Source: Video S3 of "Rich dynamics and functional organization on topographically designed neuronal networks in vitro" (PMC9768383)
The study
The authors grow primary cortical neurons from embryonic Sprague-Dawley rats on 6 mm discs of PDMS (silicone) that are flat (control), or carry a relief about 70 µm high of parallel tracks or of randomly placed squares. They record spontaneous activity by calcium imaging over about two weeks and analyse network dynamics and effective connectivity.

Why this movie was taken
It shows one whole tracks culture (bands 300 µm wide, 300 µm apart) at day in vitro 14, unstimulated, with excitation and inhibition both active. Neurons express the calcium sensor GCaMP6s, delivered by virus; grey-level brightness rises when calcium rises with neuronal activity. Glia are present but not labelled. Single panel, wide-field fluorescence, low magnification (2.5x objective), single cells not resolved. In the paper's maps the tracks run vertically; the frames carry no track labels. Printed clock 1.00 to 119.80 s, about 5x playback; scale bar 0.5 mm.

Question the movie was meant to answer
Where does spontaneous activity appear in a tracks culture, how much of the culture takes part in each event, and how does activity travel relative to the tracks?

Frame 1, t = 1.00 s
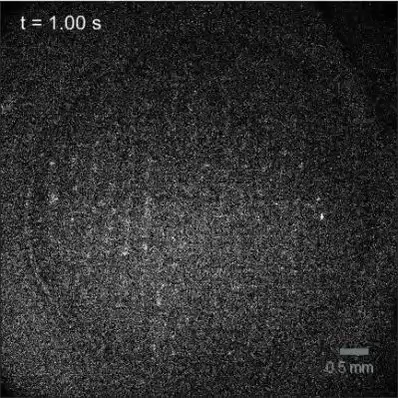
This culture is a two-week-old network of rat cortical neurons, excitatory cells plus a minority of inhibitory interneurons, growing with unlabelled glia over silicone bands about 70 µm high. With no outside input, such networks in other work generate their own activity: a few neurons fire by chance or intrinsically, recurrent glutamatergic synapses recruit their targets, and the resulting burst ends through inhibition, synaptic depression and slow potassium currents. Spikes open voltage-gated calcium channels, and GCaMP6s reports the calcium entry, rising within a few hundred milliseconds and fading over a second or more, so it shows population bursts rather than single spikes. The relief probably guides neurites along the bands and makes connections across the steps rarer; if so, activity should travel more easily along tracks than across them, and some events should stay confined to part of the culture.

At this moment the network is between bursts. GCaMP6s is near baseline across the disc, with no region raised together. A few faint lines on one side, which I will call the near side, already mark tracks through resting sensor fluorescence, probably where neurons are denser or express more sensor. The few scattered bright points could be small groups of active neurons or cells with high resting calcium; one frame cannot tell. The broad, faint glow mid-culture may simply be uneven illumination.

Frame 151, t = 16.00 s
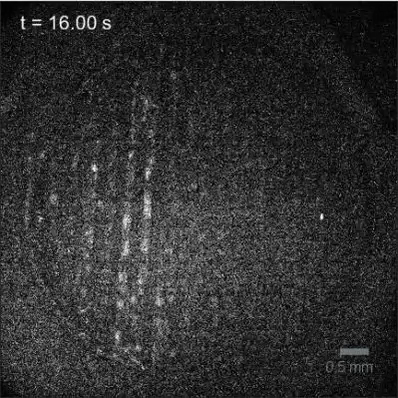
A burst is igniting in the network. After about 14 s of quiet, GCaMP6s rises at about 15.2 s in a faint line on the near side, over some 3 mm along the tracks, together with a few patches nearer the rim. Only from 15.8 to 16.0 s does it rise in the two strong lines, the nearest of which lies about 0.6 mm further in, while the rest of the disc is still near baseline. The weak line is therefore a likely starter: its neurons reach threshold first and probably excite the denser strong lines, although spiking elsewhere too sparse to detect could drive both. The line lying between them does not light first, so the excitation seems to skip a step, perhaps through neurites bridging it. In other cortical cultures, bursts also start in moderately active zones near, but not at, the network boundary (PMC6554329).

Once recruited, the strong lines rise together over about 4 to 5 mm, as recurrent excitation carried by neurites guided along the relief would allow. They lie about 0.35 mm apart, close to half the 0.6 mm repeat, so they could be a ridge and its adjacent groove, or two band edges.

The isolated bright point in the silent far half has stayed constant, so it is probably not activity.

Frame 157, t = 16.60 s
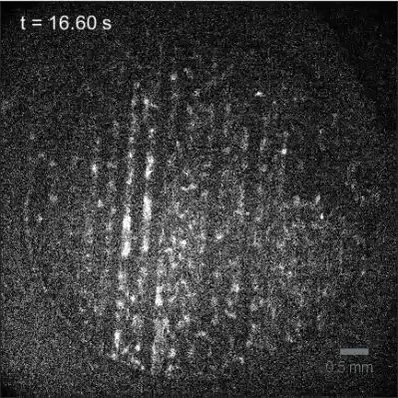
The burst is sweeping across the tracks toward the whole culture. GCaMP6s rises in neurons progressively farther from the strong lines: in the next line and mid-culture by 16.2 s, in the far half from about 16.4 s, and near the far edge by 16.6 s. The front is uneven, with a pause of about 0.3 s between mid-culture and the first far columns.

The front covers about 3.5 mm, some six ridge-groove repeats, at roughly 5 mm/s. Unmyelinated cortical axons conduct far faster, hundreds of mm/s, so the delay probably reflects each group integrating sparse input across the steps until it reaches threshold, though slow GCaMP6s kinetics blur the timing. Along the tracks the contrast is strong: each strong line reaches half its rise over nearly 4 mm within about 0.1 s. That fits dense coupling lengthwise, although input arriving along the whole side of a line would look similar.

Calcium still climbs slightly in the strong lines, which probably hold denser or harder-firing neurons. Newly recruited neurons form shorter, weaker patches, some in columns along the tracks. The relief therefore does not block spread here, and probably slows or shapes it.

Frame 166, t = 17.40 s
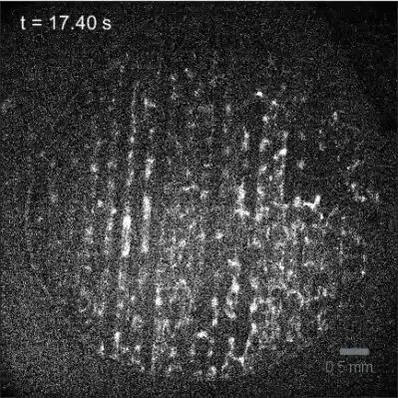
The burst has now recruited neurons almost to the far edge, and its peak has moved across the tracks: GCaMP6s climbs in the far half until about 17.2 s and then nearly levels off, while mid-culture and much of the first strong lines begin to fade. Since GCaMP6s lags the end of spiking, firing in the early neurons has probably already dropped, through synaptic depression, slow potassium currents and inhibition, while late-recruited neurons are at or just past their peak firing.

The far neurons show more of the network's wiring. Some light up as columns along the tracks, but others form loops, forks and one cross-track chain about 0.4 mm long. These are probably clustered neurons and bundled neurites, possible bridges over the steps, though the chain strengthens as a whole, so no conduction along it is resolved. A patch in the upper far half stays dark beside active columns, either sparsely populated or not recruited.

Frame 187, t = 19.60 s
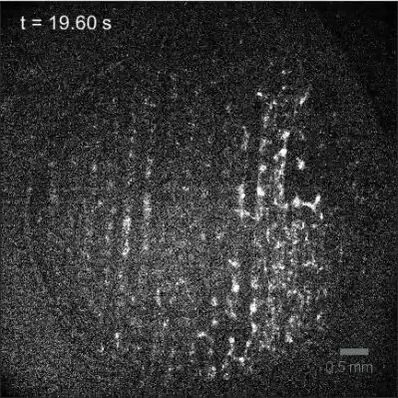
The burst is ending in most of the culture but continues in a group of neurons in the far half. GCaMP6s sinks toward baseline in mid-culture and, more slowly, in the first strong lines, about as expected from calcium clearance and sensor decay once firing stops. In the upper far columns calcium instead climbs again until about 18.4 s and holds until about 19.6 s, and a short branch above them lights up clearly only from about 18.2 s. Slow sensor decay cannot produce a rise, so these neurons probably keep firing, sustained by strong local recurrent excitation or weaker inhibition.

Shutdown does not simply follow recruitment order, since the neurons at the extreme far edge joined late yet fade early. The persistent group spans under 2 mm across the tracks but about 5 mm along them, suggesting a strongly coupled module elongated with the relief. Part of the dark patch beside it remains silent.

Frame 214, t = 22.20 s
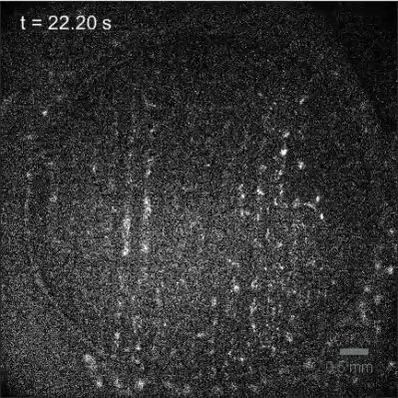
The far module finally shuts down while a second, smaller event starts elsewhere. GCaMP6s in the far columns holds until about 20 s, then falls steadily, as expected once spiking stops, leaving scattered bright spots along the columns and the cross-track chain. Between 21.4 and 21.8 s the two strong near-side lines, which had been fading, brighten again, and sensor decay cannot explain that. They fell quiet first, so their synapses have probably partly recovered, whereas the far neurons, which fired longest, are probably still depressed and do not rejoin.

Rounder patches also light up just outside the faint 6 mm disc outline, first below the near half from about 21.4 s, then at the upper near rim and beyond the lower far edge by 21.6 to 21.8 s. These are probably neurons on the surface around the disc, since such silicone casts are mounted on glass coverslips (PMC12339894); they form no track-like lines. Their activity slightly precedes the strong lines' rise, by about one 0.2 s step, so they may have triggered it through neurites crossing the rim. The starter line of the first burst does not lead this time: it is still dim at 22.2 s. No path is visible, and a common or independent origin remains possible.

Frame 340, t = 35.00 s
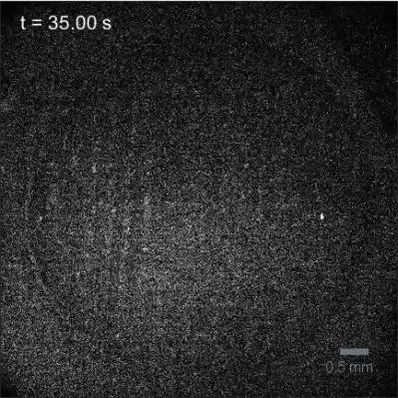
The second event spreads a little further, the network quiets, and then one line fires on its own. At about 22.6 to 22.8 s, a second after the strong lines, GCaMP6s rises almost at once in the starter line, in short lines toward the near edge and along the rim strand, peaking near 23.2 s. The far module only keeps dimming. Activity therefore moved into near-side neurons, perhaps from the strong lines across the steps or around the rim, where patches were already active. The lack of far-side recruitment fits lingering depression there, though weak coupling could also explain it. Most signals fade by 26.6 to 28.6 s, probably as calcium is cleared after firing stops.

At about 29.0 s the starter line lights again over some 3 mm and fades by about 33 s, while the strong lines and everything else stay at baseline. Its calcium rises about as much as just before the first burst, so these neurons can fire as a group without igniting the network; their targets were probably still depressed or inhibited about 7 s after the strong lines last fired. The constant far-side point outlasts everything, supporting its reading as a non-active cell or debris.

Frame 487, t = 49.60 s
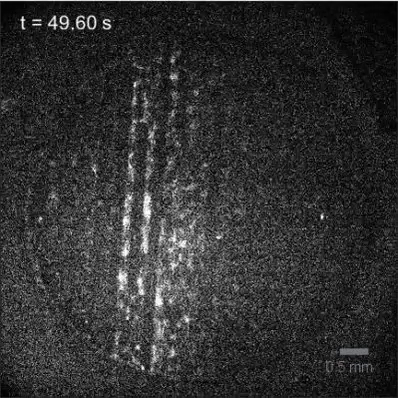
After about 14 s near baseline, the starter line again fires first and the network follows. GCaMP6s rises in that weak near-side line at about 47.2 s; by 47.4 s the central segment of the farther strong line responds, and by 47.6 s both strong lines are active along about 5 mm. This repeats the order of the first burst, so the weak line probably triggers while the strong lines, dense and strongly interconnected, amplify once their synapses and potassium currents have recovered.

What differs is the next step. In the first burst activity left the strong lines within about 0.4 s; here it stays in them for nearly 2 s, while the nearer one keeps climbing. Only at 49.4 s do a third line, along most of its length, and patchy mid-culture groups light, strongest in the lower half. Crossing this step therefore seems to be a threshold event: neurons beyond it probably had to integrate prolonged input before recurrent excitation took over there.

By 49.6 s the active neurons span about 5 mm along the tracks but only about 1.5 mm across. Neurons toward the near edge stay almost silent, so participation varies between events. The far half is quiet. Small spots between the line ends at the lower rim hint at another cross-track link.

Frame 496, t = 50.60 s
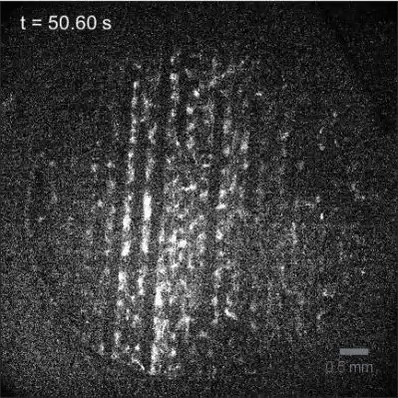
The third event is also becoming culture-wide: recruitment keeps crossing the tracks from the strong lines into the far half. GCaMP6s rises first in mid-culture groups (49.6 to 49.8 s), then in the columns beyond them (about 50.0 s), and in scattered far-edge neurons by 50.4 to 50.6 s. From the third line to the far edge this is about 3.5 mm in 1 s, somewhat slower than the first burst but in the same order.

The mid-culture columns, over 3 mm long, reach half their rise along most of their length within about 0.2 s. This fits faster spread along tracks, although a broad front arriving from the side would look similar. A 1 mm oblique chain near the upper rim brightens early, possibly a neurite bridge over the steps.

The strong lines pause at a plateau until about 50.2 s and then climb again steeply, together with the line just to their near side. A second rise after mid-culture has joined suggests that mid-culture sends excitation back across the step, so coupling there is probably reciprocal.

Far neurons join again after about 30 s of rest, which favours temporary depression over weak coupling in the second event. Neurons nearer the rim join late and weakly, so spread is asymmetric.

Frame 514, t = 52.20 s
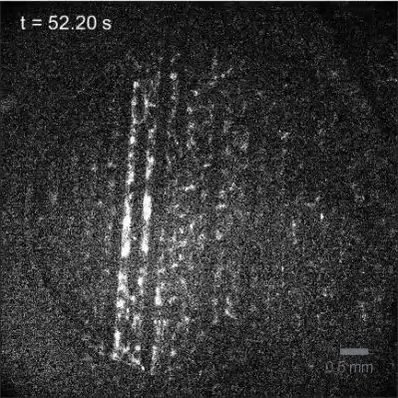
The third event passes its peak and contracts back onto the two strong lines. Far-edge neurons brighten until about 51.0 to 51.2 s, and between 50.8 and 51.2 s neurons just beyond the upper far rim light too, so recruitment continues past the disc edge. The third line already fades after 50.6 s, and from about 51.4 s GCaMP6s falls across mid-culture and the far half, as expected when spiking has stopped there. The strong lines instead climb to about 51.2 to 51.4 s, to nearly twice their earlier plateau; the farther one then declines slowly while the nearer one stays high, filling its gaps toward the lower rim. Sensor decay cannot cause that rise, so these neurons probably keep firing on strong local excitation, boosted by returning mid-culture input.

This reverses the first burst, when the strong lines faded early and the far module persisted. Prolonged firing is therefore not a fixed property of the far module; incomplete recovery, or weaker input this time, may have cut its response short.

The third line fades although it lies only about 0.35 mm from the farther strong line. The sustained group is thus about 0.35 mm across but 5 mm along the tracks, probably because coupling is stronger lengthwise. A short oblique chain still links the line ends at the lower rim.

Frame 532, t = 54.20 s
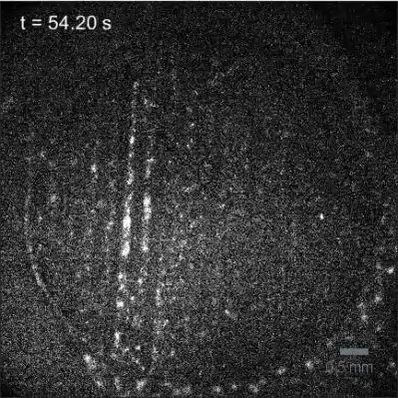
The third event is leaving the tracks: as the two strong lines wind down, neurons along and outside the disc rim fire. From about 52.4 to 52.6 s GCaMP6s rises almost at once in patches from below the near half to beneath the disc, in the curved strand, about 2.5 mm long, along the near rim, and more weakly beyond the lower far edge, where a faint rise had begun by 51.2 s. These sites span several millimetres but differ by little more than one 0.2 s step, so no direction around the rim can be read; outlying neurons may be driven from several points, by near-side and far-side outputs of the same burst. The strand probably marks neurons or neurite bundles that follow the rim as an edge, much as others follow the tracks.

In the second event the outside neurons led the strong lines; here they follow by seconds. Coupling is therefore probably reciprocal, and the chain at the lower rim is one possible exit.

The starter line and short lines toward the near edge fire again from about 52.6 s, weakly. The strong lines dim, the farther one first and the nearer one mainly after 53 s, fastest at their ends, as expected once firing stops, while mid-culture and the far half return toward baseline.

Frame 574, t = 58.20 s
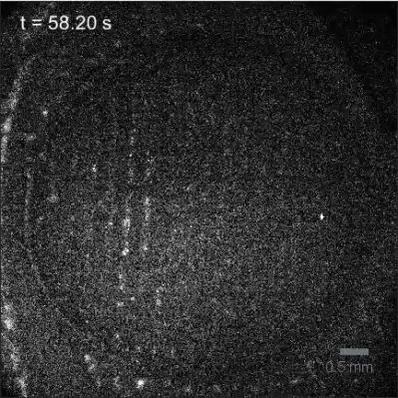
The network's activity has moved outward and is now passing between groups of neurons outside the disc. As the third event dies away on the tracks, patches below the near half fire a second time: their calcium, which had been falling or level, rises again between about 55.6 and 56.6 s. Just afterwards, between 56.4 and 57.0 s, GCaMP6s rises along two arcs beyond the near rim, each more than 1.5 mm long. They seem to follow one outer boundary, perhaps a well or substrate edge, where neurons may collect as they do along tracks and rim.

The order suggests that the below-disc neurons, rather than the near-rim strand that fired about 4 s earlier and has dimmed, are the nearest candidate source for the arcs. Recruitment from outside the field, or an independent burst, remains possible. From 56.8 s, and strongly by 58.0 s, spots on the upper near rim brighten next, so activity reaches the rim beside the upper arc.

Elsewhere firing has probably stopped. The strong lines fade steadily over several seconds, their central segments lasting longest, and the far-rim patches are mostly gone by 57.0 s.

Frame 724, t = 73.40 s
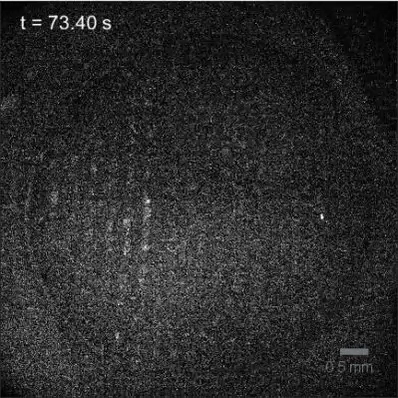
Activity first creeps around the rim, and then the network fires its first large event that stays confined. From about 57.8 s at the upper near rim, patches light one after another along the top of the disc, reaching past its midpoint by 60.6 s: roughly 5 mm in 3 s, or about 1.5 mm/s. Such slow, orderly spread suggests a thin chain of neurons, each group driving the next. It dies out before completing the circle, and by 63.4 s the culture is nearly quiet.

At about 63.8 s the starter line fires again, more weakly. A small spot at the centre of the farther strong line responds from about 64.2 s and holds for more than half a second; then, between 64.8 and 65.2 s, both strong lines ignite over about 5 mm lengthwise but only 0.4 mm across. The spot is probably the entry point, where local excitation builds until the line crosses threshold. The third line, mid-culture and far half do not respond.

Mid-culture last fired about 15 s earlier, so it may still be depressed or inhibited. The strong lines fired longest last time yet reignite, probably through denser mutual excitation or faster recovery. Oblique chains between them in the lower half may help them act as one module.

Their calcium falls gradually from about 67 s, lasting longest in central segments, and nears baseline by 73.4 s.

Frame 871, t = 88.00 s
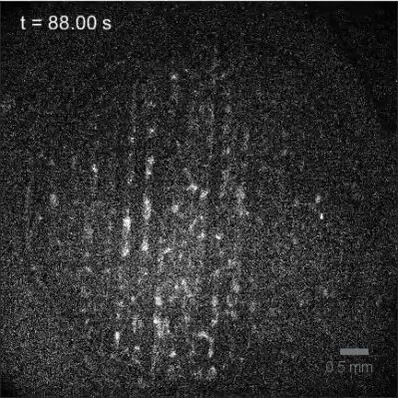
The network first repeats its confined event, then fires a culture-wide one, and the starter line leads both. It rises at about 76.6 s; by 77.0 to 77.2 s GCaMP6s rises in the two strong lines over about 5 mm, with no mid-culture response. The event peaks lower than the last confined one and has largely faded by 80.6 s, so firing was probably briefer or weaker.

At about 87.0 to 87.2 s the starter line fires again, the strong lines follow at 87.6 s, and within another 0.2 to 0.4 s neurons across mid-culture light up as columns, hooks and patches, strongest toward the lower rim, with the first spots near the far edge. The strong lines are dimmer than at their last burst and no longer dominate, but they still lead mid-culture. They are probably incompletely recovered after about 10 s, while mid-culture is rested and responds strongly.

The strong lines have now fired four times since 47 s, at intervals of about 10 to 18 s, whereas mid-culture has joined only after 33 to 38 s of rest. This supports slower recovery from depression or adaptation there, letting the same trigger and lines produce either local or global events.

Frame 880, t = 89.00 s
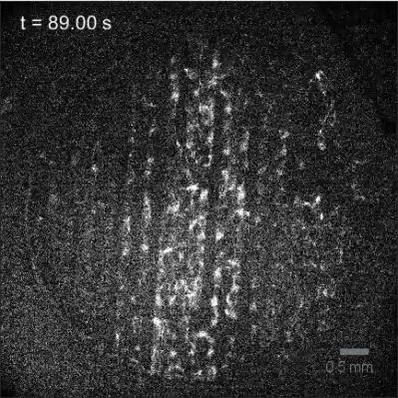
The network's latest event is becoming culture-wide, and this time mid-culture carries it. GCaMP6s climbs in the lower and central mid-culture groups to half their peak at about 88.0 s, and along the upper columns, some 3 mm further along the tracks, only about 0.1 to 0.3 s later. Activity therefore spreads lengthwise at more than 10 mm/s, as neurites guided by the relief would allow. It crosses the tracks quickly too: far columns, the Y-shaped far-half chain and far-edge neurons all reach half their rise by 88.1 to 88.2 s, and an upper far loop follows at about 88.2 to 88.4 s, again after nearly 40 s of rest. The crossing from the strong lines to the far edge takes about 0.5 s, slightly faster than in the first burst and about half the time of the third event. A rested, strongly firing mid-culture probably delivers input to many far groups at once.

The strong lines peak at about 88.2 s and then dim while mid-culture goes on rising to about 89 s. Their weak lead was enough because mid-culture's own recurrent excitation probably amplified the input. The near side beyond the starter line is not yet recruited, again showing asymmetric spread.

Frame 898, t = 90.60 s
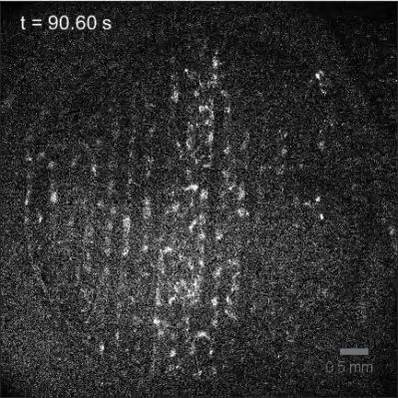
The culture-wide event is shutting down in mid-culture and the far half while neurons on the near side take their turn. GCaMP6s falls from about 89 s in the far half, where the Y-shaped chain shrinks to a few spots, and from about 89.4 s in mid-culture, as expected once firing has stopped; the lower mid-culture patches and upper central loops fade more slowly. Neurons beyond the upper far rim light at about 89.2 s, as they did late in the third event, so the burst again spills past the disc edge.

On the near side, a patch about 0.5 mm inside the rim leads from 90.0 to 90.2 s, the upper rim strand follows by 90.2 to 90.4 s, and short lines between it and the strong lines brighten at 90.4 to 90.6 s. The near side is therefore late rather than left out. Its rim-first order suggests input arriving around the edge of the culture and then spreading inward across the steps; the neurons outside the far rim could be part of that route, but no continuous path is visible. The nearer strong line stops dimming and begins to brighten by 90.6 s, so its neurons may be firing again on this returning input. A faint patch beyond the far rim also appears by about 90.2 s.

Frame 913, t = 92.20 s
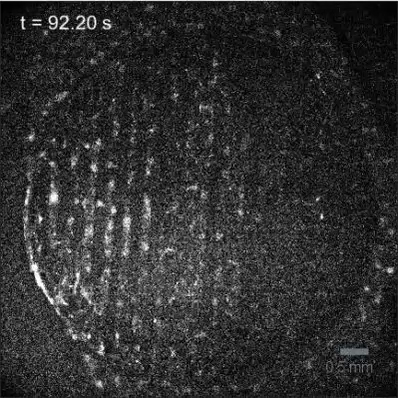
The network now fires a returning wave that runs inward from the near rim before sweeping along it, while mid-culture goes quiet. The patch near the rim and the upper strand, already rising, are followed at about 90.8 s by the starter line and the line beside the strong lines, and by 90.8 to 91.0 s both strong lines reignite. Activity thus crosses about 1.3 mm of tracks in roughly 0.8 s, against the usual direction. This supports input entering at the rim, and it shows that the steps can be crossed both ways.

Recruitment then extends along the near side: oblique chains and line ends at the lower near edge join by about 91.2 s, and the lower strand brightens most steeply from 91.4 to 91.8 s. The chains may link the line ends to it.

The strong lines refire only about 3 s after their last rise, probably because that burst was weak and left little depression. Mid-culture, which has just fired hard, does not rejoin; it is probably depressed.

Neurons outside the disc take part widely: along the upper rim from about 90.6 s, beyond the lower far edge from about 91.4 s, and below the near half from about 91.6 s. By 92.2 s the strong lines are fading.

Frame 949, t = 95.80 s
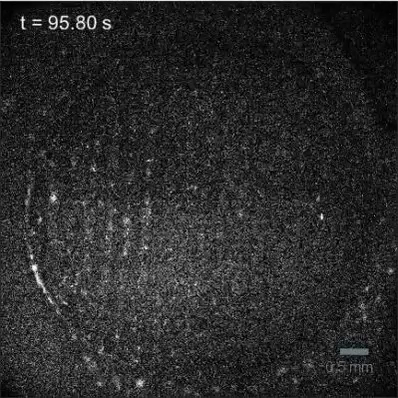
The returning wave burns out on the tracks while its last active neurons lie along and outside the rim. GCaMP6s falls in the near-side lines and oblique chains from about 92.8 s, and more slowly in the two strong lines, whose central segments are still faintly visible at 95.8 s. This smooth decline over seconds is what calcium clearance and sensor decay should give once firing stops.

Neurons outside the disc, which had already joined, differ in timing. The patches beyond the lower far edge are near their peak by 92.4 s and then hold, whereas those below the disc go on strengthening until at least 94 s. Below the near half the rise passes from the end of the lower strand to patches about 1 mm further around, so that part of the periphery probably receives its input from the strand. The upper rim and far patches lit too early for the same route and may have been driven separately.

The lower strand stays bright until about 94 s and thins slowly, so its neurons probably fired longer or are packed more densely. One patch below the disc also outlasts its neighbours. Mid-culture stays silent, consistent with lingering depression.

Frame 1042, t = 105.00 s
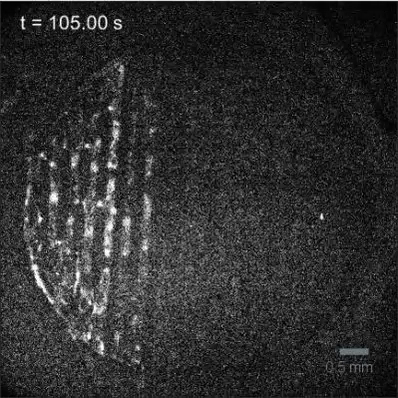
The network rests for about 8 s, then fires a near-side event. The patches outside the disc have mostly faded by 99.0 s and the rim strand dims until 103.6 s. At 104.2 to 104.4 s the starter line begins to rise, and by 104.6 s almost the whole near side is active: about six lines and the strand, over some 5 mm along the tracks but only 2 mm across. The starter line's lead is short this time, 0.2 to 0.4 s, so the surrounding near-side neurons were probably close to threshold.

The two strong lines are amplifiers in some events only. Here they light in segments, while the line just to their near side, which lies between them and the starter line and was weak in earlier events, dominates over about 4 mm. The same trigger can thus recruit different neighbours, presumably those best recovered or most excitable at the time.

Activity stops sharply at the farther strong line. Mid-culture fired about 16 s ago, so its silence fits lingering depression, though weak drive from the segmented strong lines could also explain it. Near-side neurons have recovered in about 13 s. Oblique chains join line ends near the lower rim, probably helping these lines fire together across the steps; neurons outside the disc have hardly joined.

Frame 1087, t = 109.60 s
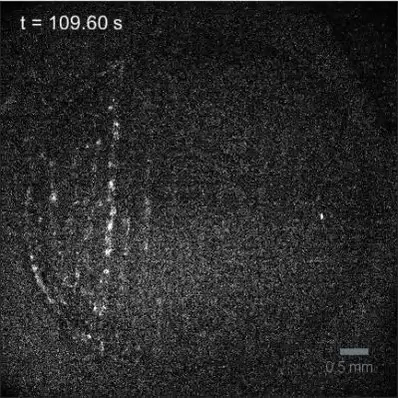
The near-side event ends without crossing into mid-culture, so it was a confined burst rather than one about to spread. Until about 105.8 s GCaMP6s still climbs in lines already active, filling gaps in the dominant line and strengthening the oblique chains near the lower rim, but no line beyond the farther strong one joins. Calcium then falls from about 106.6 s, as expected once firing stops.

Mid-culture had rested only about 17 s, so depression probably still limited it. The two strong lines, its nearest active neighbours, lit only in segments and fade early, so weak drive across the steps is an equally good explanation.

Shutdown is uneven: most near-side lines are nearly gone by 108.2 s, while the dominant line's central segments and the lower rim strand remain visible at 109.6 s, probably through longer firing or denser neurons. Neurons outside the disc stay quiet, so activity on the tracks does not always reach the periphery.

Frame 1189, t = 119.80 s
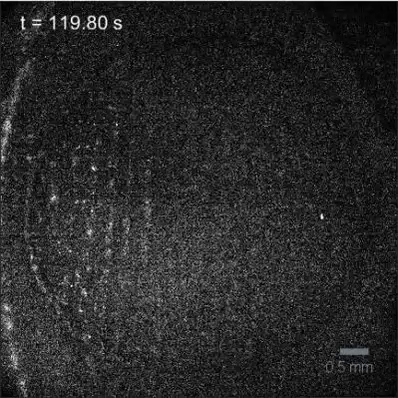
The network fires a stronger near-side burst only about 8 s after the last, and activity then appears well outside the disc. The starter line rises again first, from about 111.8 to 112.0 s; both strong lines, last time's dominant line, the near-side lines and the rim strand follow between 112.4 and 112.8 s. By 114.6 s the strong lines are fading, while the starter line itself, 0.3 mm rimward of the dominant line, becomes brightest and a cross-track row of spots, about 0.5 mm long, strengthens. The starter line then outlasts its neighbours to the end, so its neurons, previously brief, now fire long, probably sustained by the near-side network they ignited, perhaps through such bridges.

Mid-culture stays silent after about 24 s of rest, although the strong lines fire along most of their length. This weakens poor drive as the explanation and favours slow recovery there.

Neurons outside the upper near rim join at about 113.4 s, and a few beyond the upper far rim at about 116 s even though mid-culture was silent, which hints at a route around the edge. At 117.6 to 118.0 s the two outer arcs light, brightening by 119.8 s as the tracks fade. They follow the strand by about 5 s, much as after the third event, making coupling likelier than an independent burst. No path is visible, and other strand activations lacked a clear arc response, so any link is probably unreliable.

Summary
This culture is a recurrently connected cortical network that fires spontaneous population bursts. GCaMP6s reports these as calcium rises lasting seconds, mostly in lines parallel to the tracks. Recurrent excitation probably ignites each burst; depression, slow potassium currents and inhibition probably end it.

One weak near-side line, the starter line, rises 0.2 to 1.2 s before the two strong lines in seven events (15.2, 47.2, 63.8, 76.6, 87.0, 104.2 and 111.8 s) and fires alone once (29.0 s). What follows varies. Culture-wide bursts crossed to the far edge at about 16.0–16.6, 49.4–50.6 and 87.6–88.2 s; in the second, activity waited nearly 2 s in the strong lines before crossing. A far module outlasted the first burst, the strong lines the second, mid-culture the third. Bursts at about 65 and 77 s stayed in the strong lines; those at about 105 and 112 s stayed on the near side. Two events did not begin in the starter line: one at 21.4 s that began with neurons outside the disc, and a returning wave at 90.0–91.8 s that ran inward from the near rim. Neurons outside the disc often fired late, including a slow wave around the upper rim (57.8–60.6 s) and two outer arcs (56.6 and 117.8 s).

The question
The movie answers much of it. Activity appears chiefly as lines along the tracks, most often on the near side and usually first in one line about 1.2 mm inside the rim, but also in mid-culture, the far module and outside the disc. Participation varies widely: a single line, two lines (about 0.4 mm across), about 2 mm in near-side events, and nearly the whole disc in three. Lines light over about 4 mm within 0.1–0.3 s, whereas crossing about 3.5 mm of tracks takes 0.5–1 s, roughly 3.5–7 mm/s. Faster spread within tracks than across them also appears in a simulation of such cultures (PMC12614803), though its cross-track fronts were faster. Crossing can run in either direction. The relief probably biases spread without blocking it. Slow sensor kinetics, unresolved cells and the lack of a flat control here leave causation open.

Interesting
A weak line starts strong bursts. The starter line leads seven events yet is among the dimmer lines. In other cultures, initiation zones lie near the boundary in moderately active regions (PMC6554329). Fairly sure of the order; less sure that the line causes the rest. Test: silence or stimulate it alone.

Gating of mid-culture. It joined only after 33–38 s of rest, while the strong lines fired between. Depression or adaptation could gate global bursts. In a longer recording of what looks like the same culture, mid-culture joined about half of strong-line bursts after less than 30 s of rest and about four fifths after longer, so recovery probably raises the odds rather than setting a fixed delay; that recording's conditions are unknown here. Test: stimulate the strong lines at varied intervals, with potassium-channel or GABA-A blockers.

Peripheral pathway. Outside neurons preceded the strong lines around 21 s but followed them around 52 s; a wave crept along the upper rim at about 1.5 mm/s, and near-rim neurons led the returning wave at 90 s. This suggests slow, reciprocal, unreliable coupling around the edge; independent firing is possible. Low to moderate confidence. Test: cut the rim connections, stain axons, and image a wider field.

